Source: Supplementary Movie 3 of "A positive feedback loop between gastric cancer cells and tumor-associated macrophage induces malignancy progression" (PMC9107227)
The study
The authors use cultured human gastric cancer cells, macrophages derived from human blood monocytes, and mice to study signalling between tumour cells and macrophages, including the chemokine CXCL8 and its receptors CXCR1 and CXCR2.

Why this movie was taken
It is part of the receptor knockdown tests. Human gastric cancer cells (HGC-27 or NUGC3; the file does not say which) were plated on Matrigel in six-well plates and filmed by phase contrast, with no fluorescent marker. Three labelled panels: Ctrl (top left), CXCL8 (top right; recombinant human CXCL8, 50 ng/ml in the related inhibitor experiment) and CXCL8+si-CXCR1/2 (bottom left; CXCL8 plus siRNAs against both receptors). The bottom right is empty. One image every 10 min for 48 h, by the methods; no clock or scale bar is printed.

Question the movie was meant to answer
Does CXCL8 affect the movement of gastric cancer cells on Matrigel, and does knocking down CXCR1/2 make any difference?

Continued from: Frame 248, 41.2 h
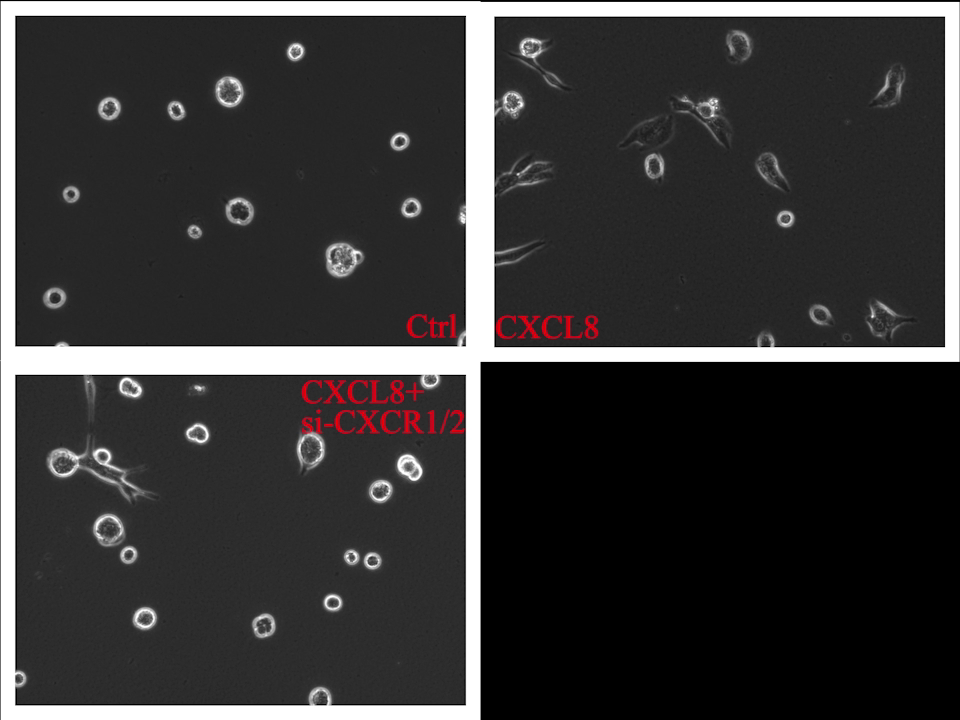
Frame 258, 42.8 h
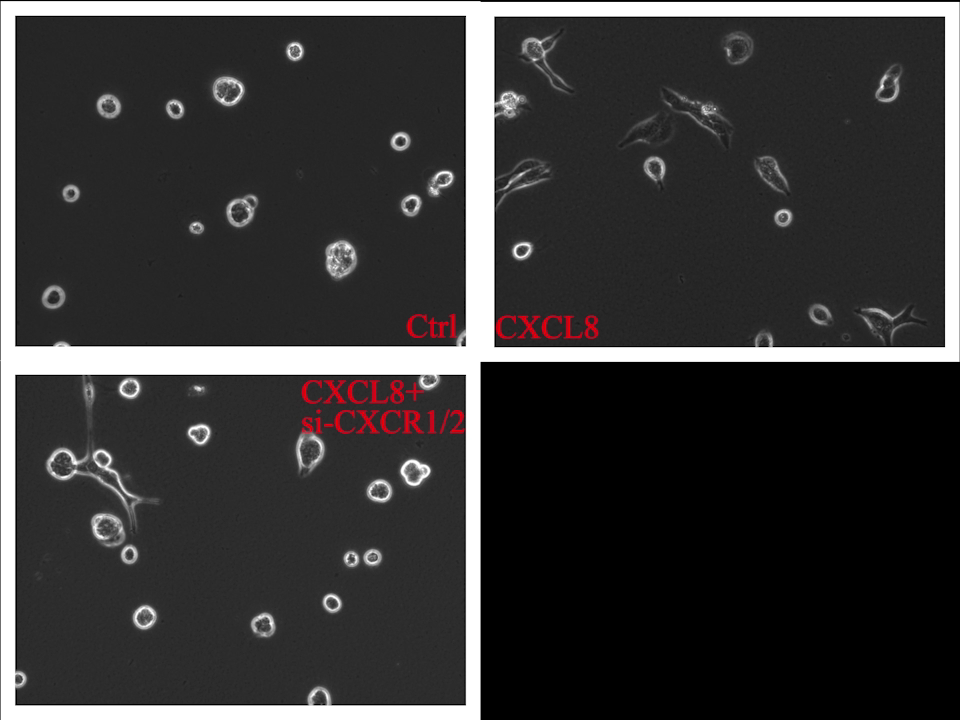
CXCL8-treated cells are again turning over their matrix grip within about an hour. The multi-pointed cell pulls in to a compact oval by 41.7 h, then rebuilds long forked arms from 42 h, fitting actomyosin contraction followed by renewed actin protrusion. The edge spindle shortens into a teardrop and is a round oval inside the field by 42.8 h, through rear release or perhaps mitotic rounding. The upper spindle lengthens until 42.5 h, then abruptly contracts into two lobes. In the irregular group beside the pointed leaf, a body that rounded up at about 41.2 h flattens back into an elongated shape by 42 h.

The knockdown group still spreads, its front holding two prongs, one reaching toward a round cluster. On the far side of the field a doublet separates into several lobes by 42 h and partly re-compacts. That unit has also moved steadily since about 27 h, by roughly its own diameter, while staying mostly rounded, so knockdown cells can shift without spreading.

The control mass reabsorbs its bud by about 42 h, so that bud was not permanent, and the central control cell withdraws its spike by about 42.2 h, so its grip was brief. That cell then forms a small bud at 42.8 h. Another control cell enters by over a diameter from 42.3 h, a bright, lumpy end leading and no lamellipodium visible, so control cells can move, perhaps by blebbing.

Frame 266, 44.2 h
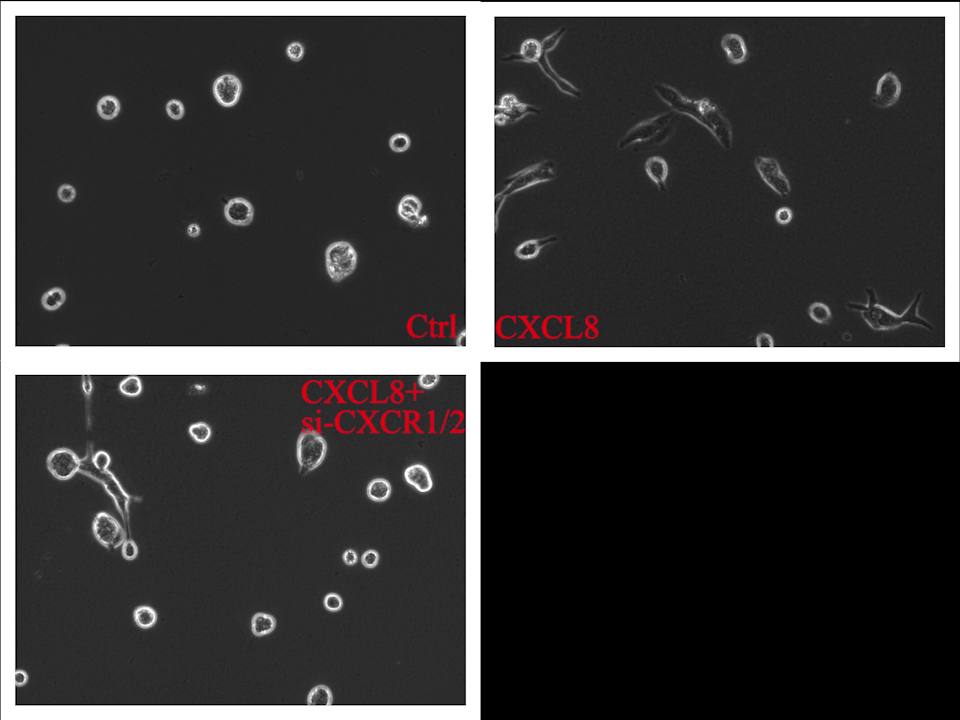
A control cell is crawling onto, and apparently across, its neighbour. The cell that recently entered moves more than a diameter, its bright lumpy end leading, touches a round neighbour at about 43.2 h and overlaps its outline by 43.7 to 44 h. By 44.2 h two outlines are showing again and the bright end lies on the neighbour's far side. Passing over or around the neighbour explains this better than fusion or lasting engulfment. The central control cell reabsorbs its bud by 43 h and regrows a short spike from about 43.8 h. None is spread.

The CXCL8-treated cell that had rounded off the edge becomes two-lobed with a sharp cleft at 43 to 43.3 h, then lumpy, and has a slender process from about 43.5 h. Division followed by readhesion fits, but two separate daughters never appear, so contraction and regrip remains possible. The upper cell becomes three-lobed by 43.5 h and is one oval by 44 h; since sisters re-adhere easily here, that neither proves nor excludes division. The star-shaped cell extends its arms further, while the crescent-shaped round cell compacts to an oval.

In the knockdown, the branched group's front favours one prong: the side prong shortens while the other appears to reach a small round cell, which tapers toward it, probably under adhesive pull. The four-lobed unit becomes three-lobed or notched from about 43.3 h without fully smoothing.

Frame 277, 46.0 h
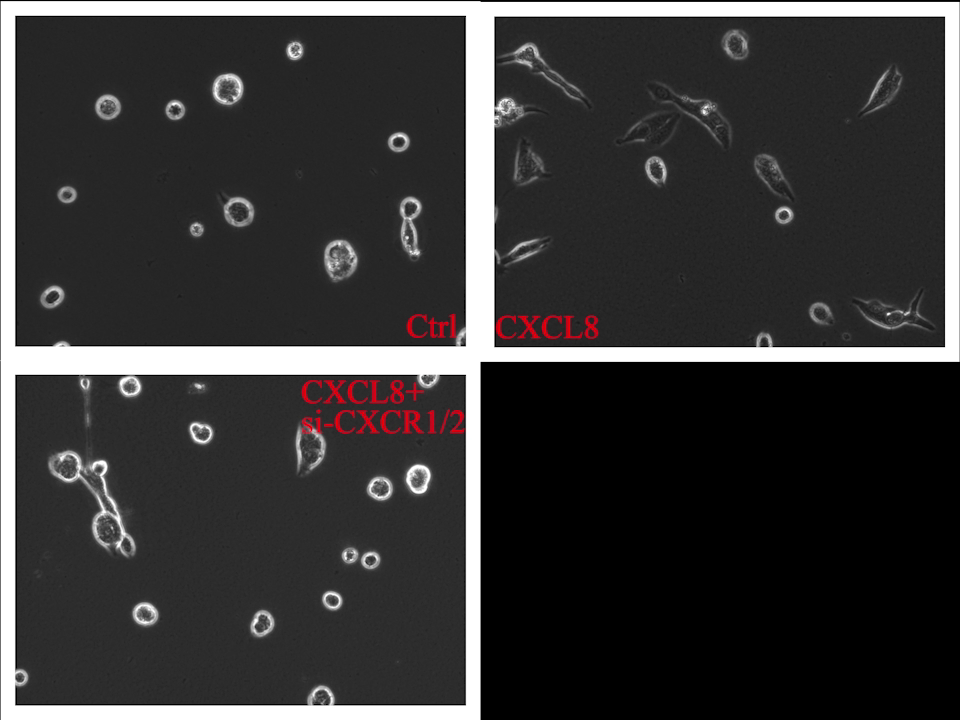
Control cells are not wholly immobile. The control cell that overlapped its neighbour draws out on the far side from about 44.3 h, and by 46 h it is a slender spindle still touching the round neighbour. This fits a cell that crawled past and briefly elongated, rather than stable fusion or engulfment. The central control cell keeps and lengthens its spike, so some matrix probing occurs without added CXCL8.

Spreading remains much commoner with CXCL8. The upper oval cell tapers by 44.5 h and is a pointed spindle by 46 h, probably as actin protrusions become anchored. The cell with a slender process rounds by 44.5 to 45 h, then is an elongated spindle from 45.3 h. A treated cell near the edge swings its front round, broadens into a triangle by 45.5 h and lets go of its long tail by 46 h. A cell that had stayed round throughout, but has been touched by crawling neighbours since about 34 h, loses its round outline from about 45.7 h and flattens into their branched chain, so contact may help to recruit it. The star-shaped cell loses its rear arms but keeps a fork, as if consolidating polarity.

In the knockdown, the branched group withdraws most of its side prong by about 45 h and packs against the round cluster and small cell, cohesion with retained contractility. The teardrop cell sharpens at both ends.

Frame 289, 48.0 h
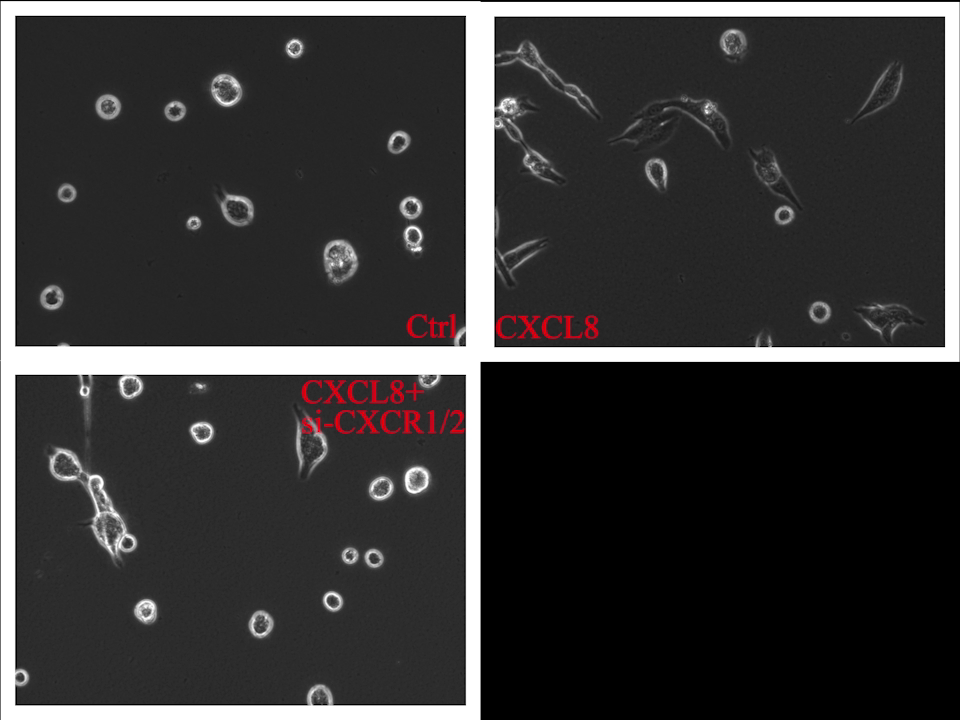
At 48 h, CXCL8-treated cells still renew their matrix grip far more than the others. The triangular edge cell stretches into a spindle by 47 h and is drawn to a thin neck by 48 h. The formerly round cell now belongs to a long, branched chain. The forked cell contracts around a bright centre at 46.3 to 46.7 h and re-flattens with several points by 47 h, and the pointed oval gains prongs at both ends. A tapered oval cell, however, rounds up.

The control spindle shortens into a small oval body at 47.3 h, so its grip was brief, while the central control cell's spike grows and the body tapers. Another control cell turns two-lobed at about 47 h and closes up.

In the knockdown, the teardrop becomes bipolar and the group's front sprouts new prongs. A third round unit puts out a short spike at 46.8 to 47.7 h but is round again at 48 h, and two others bud and re-round within about an hour, through blebbing or division.

Overall, CXCL8 mainly promotes spreading and shape turnover, with modest travel; knockdown limits this incompletely. With one field each and no CXCL8-plus-control-siRNA panel, receptor dependence is supported, not proven.

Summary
Gastric cancer cells on Matrigel balance adhesion to each other against grip on the matrix. At 0 h all three conditions hold sparse, round cells. Over the first 16 h or so cohesion dominates everywhere: touching cells compact into smooth units, probably through cadherins and cortical actomyosin, though some clefts reopen. With CXCL8, the balance then shifts. One cell shows a faint flat flap from about 11.5 h and is elongated by 16 h, and another grows spikes at about 16.7 h. A spindle appears by 24 h, and by 34.8 h several cells are spread or branched. These cells repeatedly contract and respread, often within an hour or two, as expected if actin protrusions form integrin adhesions that then fail under myosin tension; some episodes look like divisions. By 48 h most treated units are elongated or pointed. Control cells stay mostly round; a central cell extends a spike briefly at about 41 h and again from 43.8 h, and one cell that crawls past a neighbour is a spindle at 46 h and shortens at 47.3 h. In the knockdown, a branched group enters from about 27.8 h and another unit sprouts spikes from about 32 h, but most stay round. In all conditions the typical outline grows to two or three times its starting area, through mergers, growth and probably division with sisters staying together.

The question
The movie answers partly. CXCL8-treated cells spread, polarise and change shape far more than controls: at 44 h about 8 of 13 treated outlines are elongated or irregular, against none of 11 in the control and 2 of 10 in the knockdown. The effect on travel is not clear. Most units in every condition end within about one starting cell diameter of where they began; the largest treated shifts are about two diameters, and one rounded knockdown unit moves as far. With the knockdown, fewer cells spread, consistent with CXCR1/2 mediating much of the response, but the branched group (34.8 to 48.0 h) and the late bipolar unit (48.0 h) show incomplete suppression. A sister movie of the same paper with the CXCR1/2 inhibitor repertaxin points the same way: CXCL8-treated cells spread, inhibitor-treated ones stay round, and a few controls become spindles by 48 h, so late spreading without CXCL8 is not unique to this field. There is one field per condition, no measure of knockdown and no CXCL8 plus control-siRNA panel, so neither statistical strength nor receptor specificity can be judged.

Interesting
1. Treated cells respond late. In endothelial cells CXCR1 activates RhoA within 1 to 2 minutes [PMC4748698], yet clear spreading here starts at about 16 h. Building adhesion to the gel, new gene expression or matrix remodelling may be limiting; the few control and knockdown cells that spread do so even later, as if CXCL8 advances a slow process. The delay is clear here; its cause is a guess. Adding CXCL8 after overnight attachment, with transcription or protease inhibitors, would test it.

2. Spreading often occurs in large units or former pairs, including the tapering control unit, while several small single cells stay round throughout. One treated single cell flattens only at about 45.7 h, after long contact with crawling neighbours. Contact, cell size or cell-cycle stage may favour matrix grip. Confidence is low, because some singles spread early and one treated former pair is round at 48 h. Plating sorted singles and doublets with a cell-cycle reporter, with or without cadherin blocking, would help.

3. Spreading knockdown cells sit mainly in one connected group that pulls in round neighbours. They may share residual receptor or mechanical cues. The clustering is clear, its cause uncertain, and two separate units also grow spikes. Single-cell receptor staining after filming, plus traction imaging, could distinguish these.

